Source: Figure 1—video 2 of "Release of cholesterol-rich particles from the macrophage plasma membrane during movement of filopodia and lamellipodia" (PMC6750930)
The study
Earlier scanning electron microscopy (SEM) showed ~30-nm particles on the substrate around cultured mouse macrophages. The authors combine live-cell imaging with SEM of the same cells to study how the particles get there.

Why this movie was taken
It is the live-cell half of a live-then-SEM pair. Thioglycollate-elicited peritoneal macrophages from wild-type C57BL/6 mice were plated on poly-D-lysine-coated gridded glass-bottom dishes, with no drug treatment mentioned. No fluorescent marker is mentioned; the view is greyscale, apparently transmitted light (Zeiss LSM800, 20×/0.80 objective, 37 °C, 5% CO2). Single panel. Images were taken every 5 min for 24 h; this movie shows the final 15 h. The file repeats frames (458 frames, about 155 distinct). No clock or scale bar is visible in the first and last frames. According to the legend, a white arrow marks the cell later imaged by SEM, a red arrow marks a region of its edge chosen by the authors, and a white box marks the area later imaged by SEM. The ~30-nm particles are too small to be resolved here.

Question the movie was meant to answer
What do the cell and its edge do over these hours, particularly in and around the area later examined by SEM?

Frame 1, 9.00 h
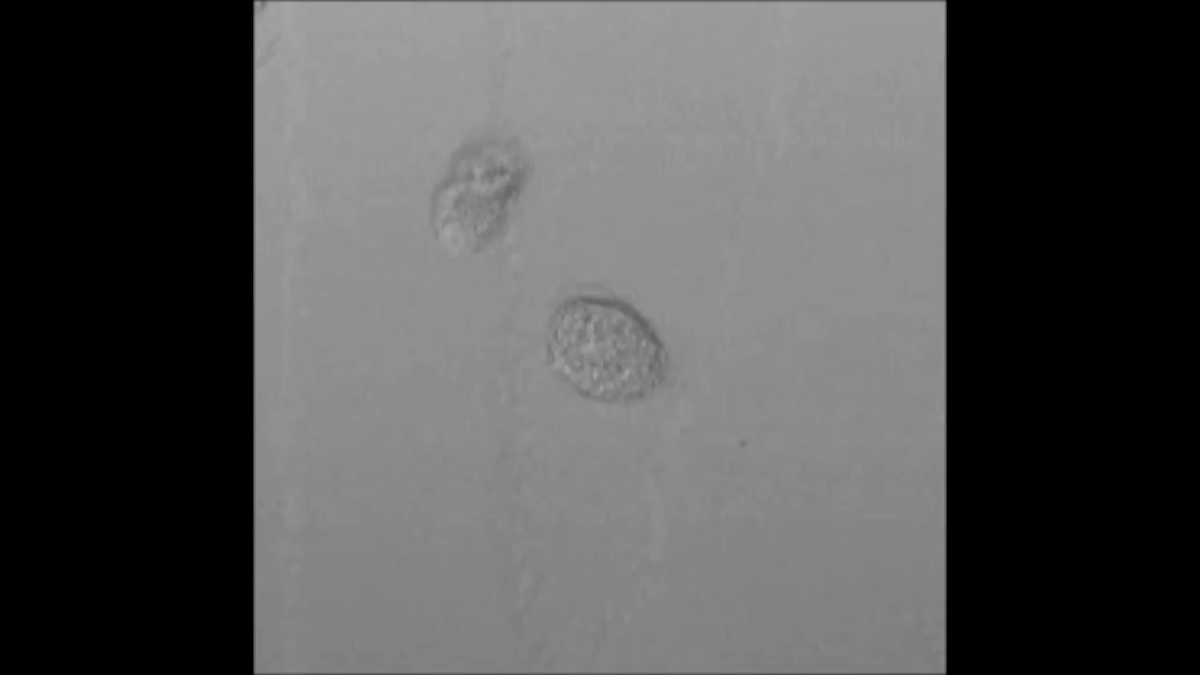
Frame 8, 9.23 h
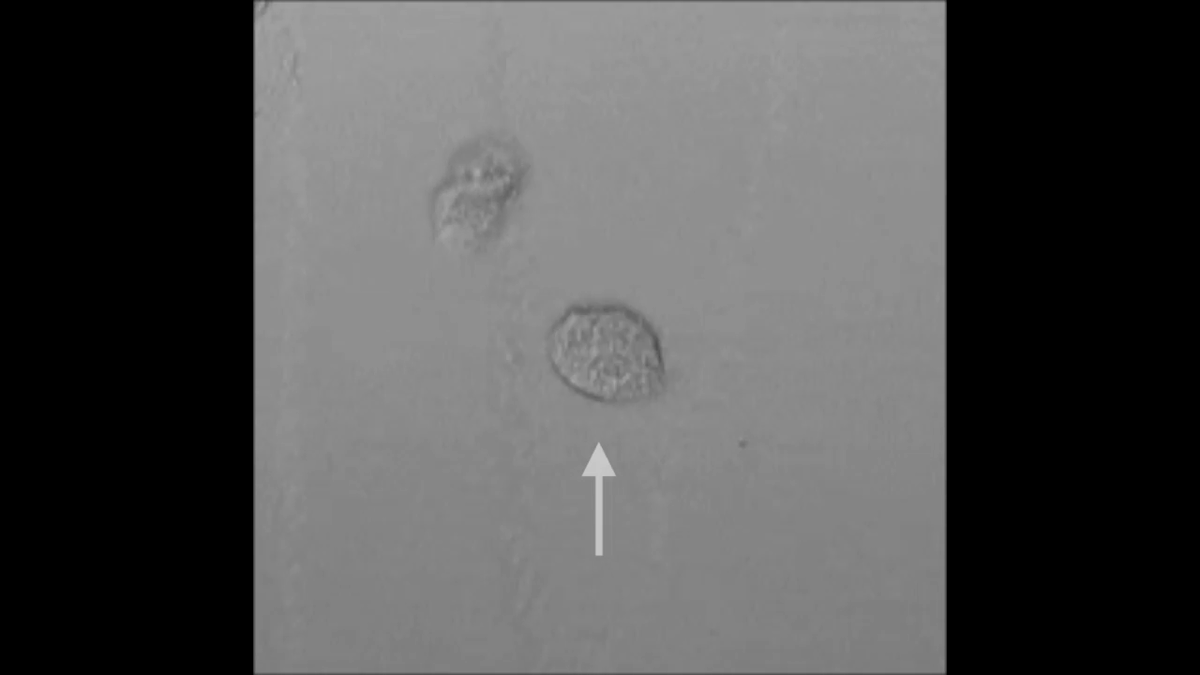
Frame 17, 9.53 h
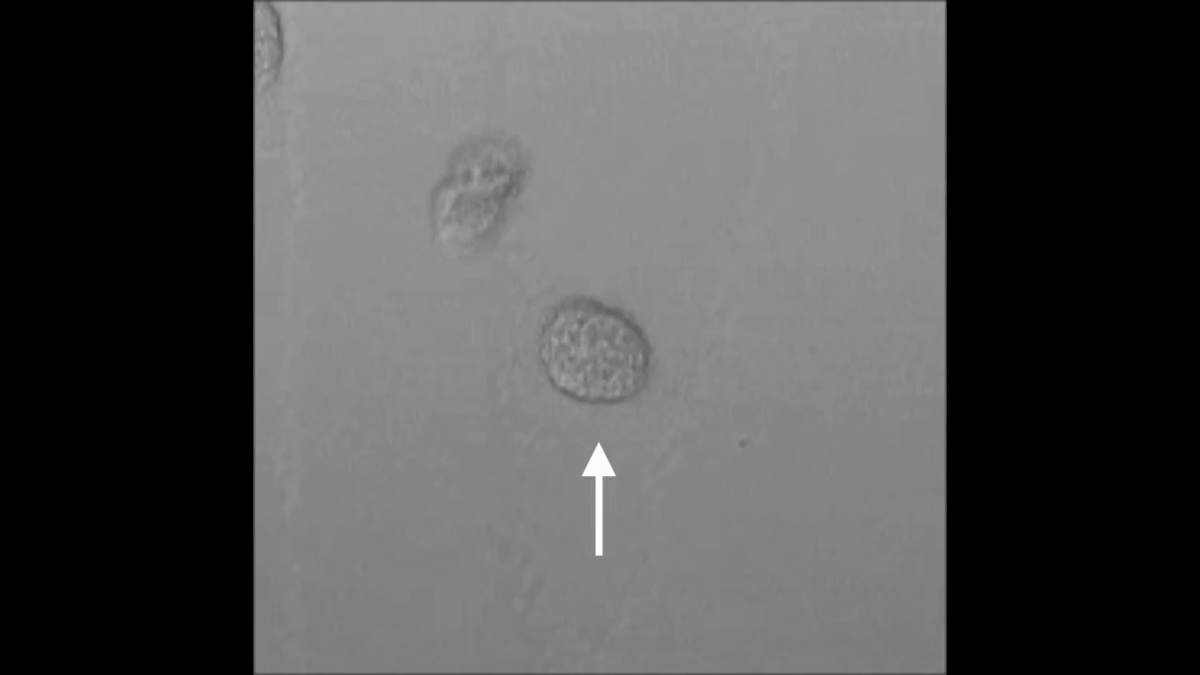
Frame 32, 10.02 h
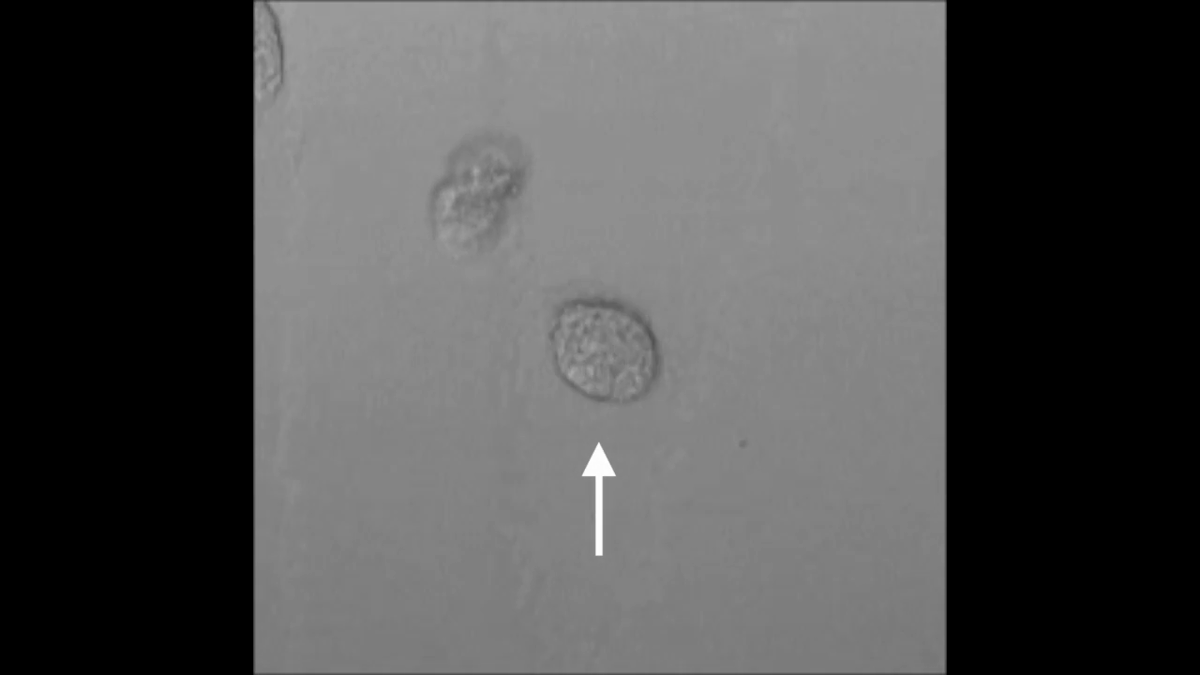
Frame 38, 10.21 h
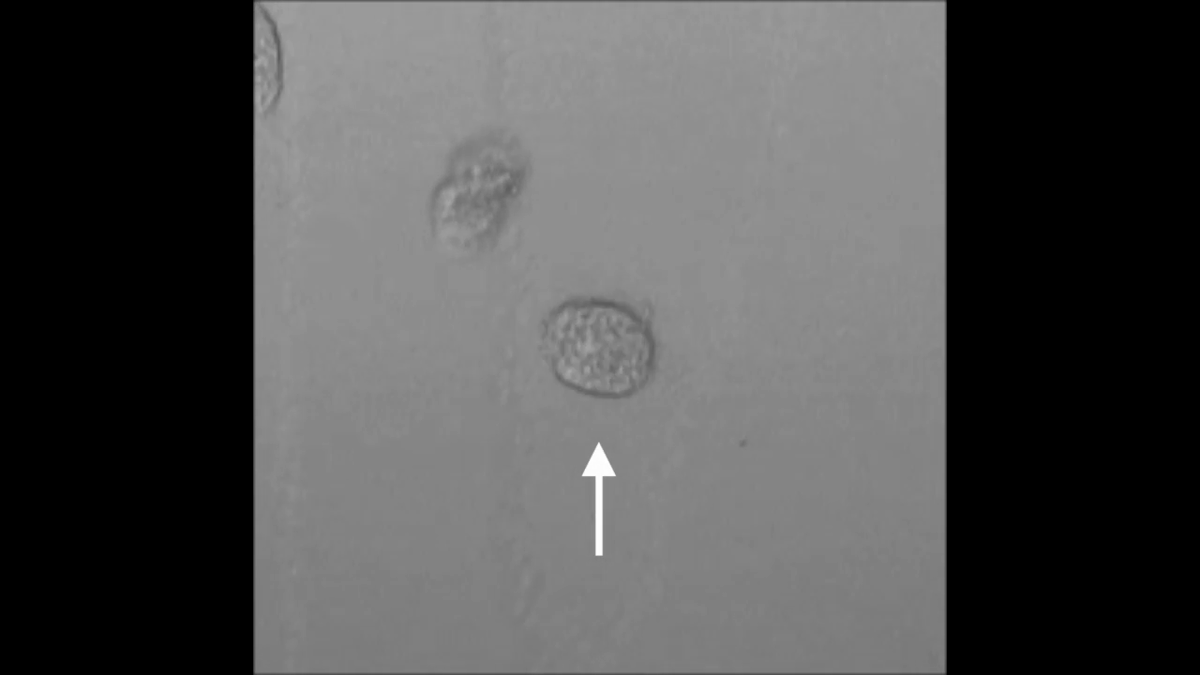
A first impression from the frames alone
The far tip seems to return to almost the same spot on the substrate for over 10 h, suggesting a long-lived anchor. Seen: when the far end draws into a corner or point (about 9.0-9.2, 15.0, 16.25, 19.1 and 19.70-19.77 h), the tip lies within a small fraction of a cell diameter of one place, although the body rocks by more than that between visits and the substrate speck stays fixed. Known: adhesions usually turn over in minutes, so repeated return to one place over hours needs an explanation. Inference: a persistent retraction fibre, a sticky patch left by the cell or a local substrate feature may recapture the edge. If so, particles in the box should be concentrated there instead of spread evenly along the withdrawn margin. The earlier notes treated each point as a separate adhesion event.

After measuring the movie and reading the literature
Macrophage "anchor point" is mostly a nearly stationary cell
In one macrophage, the pointed end seems to keep returning to one spot mainly because the cell hardly moves and only its thick body is easily seen; its thin true edge reached about 6 µm further when fixed, and later points moved off with the body.

The first reader saw the far end of a macrophage draw into a point several times over 10 h, nearly in the same place, and proposed a long-lived anchor. This is one cell, and no adhesion marker was imaged, so the cause cannot be tested here.

The points are real, and nine tips read by eye lie within about a fifth of a cell diameter. But the comparison that made this surprising fails in two dimensions: for eight frames up to 335, tips differ by up to 25 px and the body by 16.5 px. Only left-right is the tip steadier (SD 2.9 against 4.8 px).

I outlined the body in all 154 distinct images, corrected drift, and asked whether farthest points are tighter than the same shapes at shuffled body positions. For the 113 frames to 335 they are not (p 0.19), and they follow the body with slope 1.05 (0.85-1.26). Simulated anchors with 2-4 px scatter were found at least 94% of the time.

Some results lean the other way. The 12 most extended frames give p 0.03, a slope of 0.37 (-0.03 to 1.13), and 5 of 12 tips within 12 px of the reader's place, against 3 by chance. The early hand-read slope is 0.12. Whole-movie tests give p 0.013-0.017. These are uncorrected and depend on the cut-off, and the automated tip can miss the visible point by up to 36 px. They allow loose confinement; they do not establish an anchor. After the reader's window, points travel with the body (slope 1.02, r 0.94), which leaves room for an anchor that had let go.

The paired SEM shows what the tip is. In Figure 1 a thin lamella spreads past the thick body. Using the speck and a fixed substrate line seen in both images, the tip falls on that lamella about 6.5 µm inside its front; the outer particle arc lies about 15 µm beyond the tip. So the corner was not at the cell's edge when fixed. That the lamella was there earlier is an inference from faint live signal. Particles under the tip cannot be seen. A ruffle patch overlaps the place but does not show adhesion. Figure 1—figure supplement 1 shows broad lawns in other cells.

I favour an almost stationary cell whose thick body is pulled into corners by a mostly unseen lamella. The passages read do not discuss an anchor. Footprints that draw cells back are known in MDCK cells; nothing new is established here. As a by-product, the live box seems offset by up to about 9 µm from the SEM field, if the speck is the same debris.

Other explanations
1. A true anchor or sticky patch at the tip for 10 h, later released. For: small x spread; p 0.004-0.05 in selected subsets; 5 of 12 extended frames within 12 px of the place (null 95th percentile 4); early slopes 0.12 and 0.37; a bright ruffle patch in SEM maps to x 208-227, y 151-184, overlapping the place. Against: cut-off-dependent, uncorrected, frames not blind; y scatter 8 px; 7 of 12 extended frames are elsewhere; ruffles do not show adhesion. About 9%.

2. Loose confinement, e.g. by lamella shape or the substrate line. For: tip-side sectors (0 and 45 degrees) are tighter than the null in their most extended frames (p 0.01-0.04), as is the upper right (315 degrees, p 0.01 in the top quartile); the opposite pole is not (p >0.9). All-frame tests over the whole movie also give p 0.013-0.017. A fixed line lies about 35-40 px beyond the tip. Against: particles lie beyond the line, so it is no absolute barrier. About 15%.

3. Drift or codec artefact: drift and repeated frames were corrected. About 1%.

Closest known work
PMC6750930 (opened, passages and figures): same cell; particles left during lamellipodial extension and retraction; no fixed anchor in what I read. This is the nearest, and it leaves nothing established as new.
PMC8257581 (opened, passages): MDCK cells on fibronectin micropatterns leave long-lived footprints and turn back over visited ground. Same: return to visited substrate over hours. Different: whole-cell paths, epithelial cells, conditioned-substrate tests.
PMC4167701 (abstract only): filopodia adhesions mature with local lamellipodial cycles in fibroblasts; integrin imaging, not repeated return of a body corner.
PMC10431708 (abstract only): substrate-anchored fibroblast tracks guide cancer cells; different cells and structure.

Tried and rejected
Gradient-threshold masks broke at faint margins; a first contour script failed; polar dynamic-programming contours replaced them. Maximum curvature jumped between two corners. The farthest-point tip is also imperfect: it is 3-36 px from my hand-read tip in the same frames, worst in frame 326, which weakens the automated test. The first speck search window was wrong and redone. Aligning SEM by the drawn box was rejected because the speck lies outside it in the movie and inside it in SEM. Particles were not counted: the published SEM copy is too small.

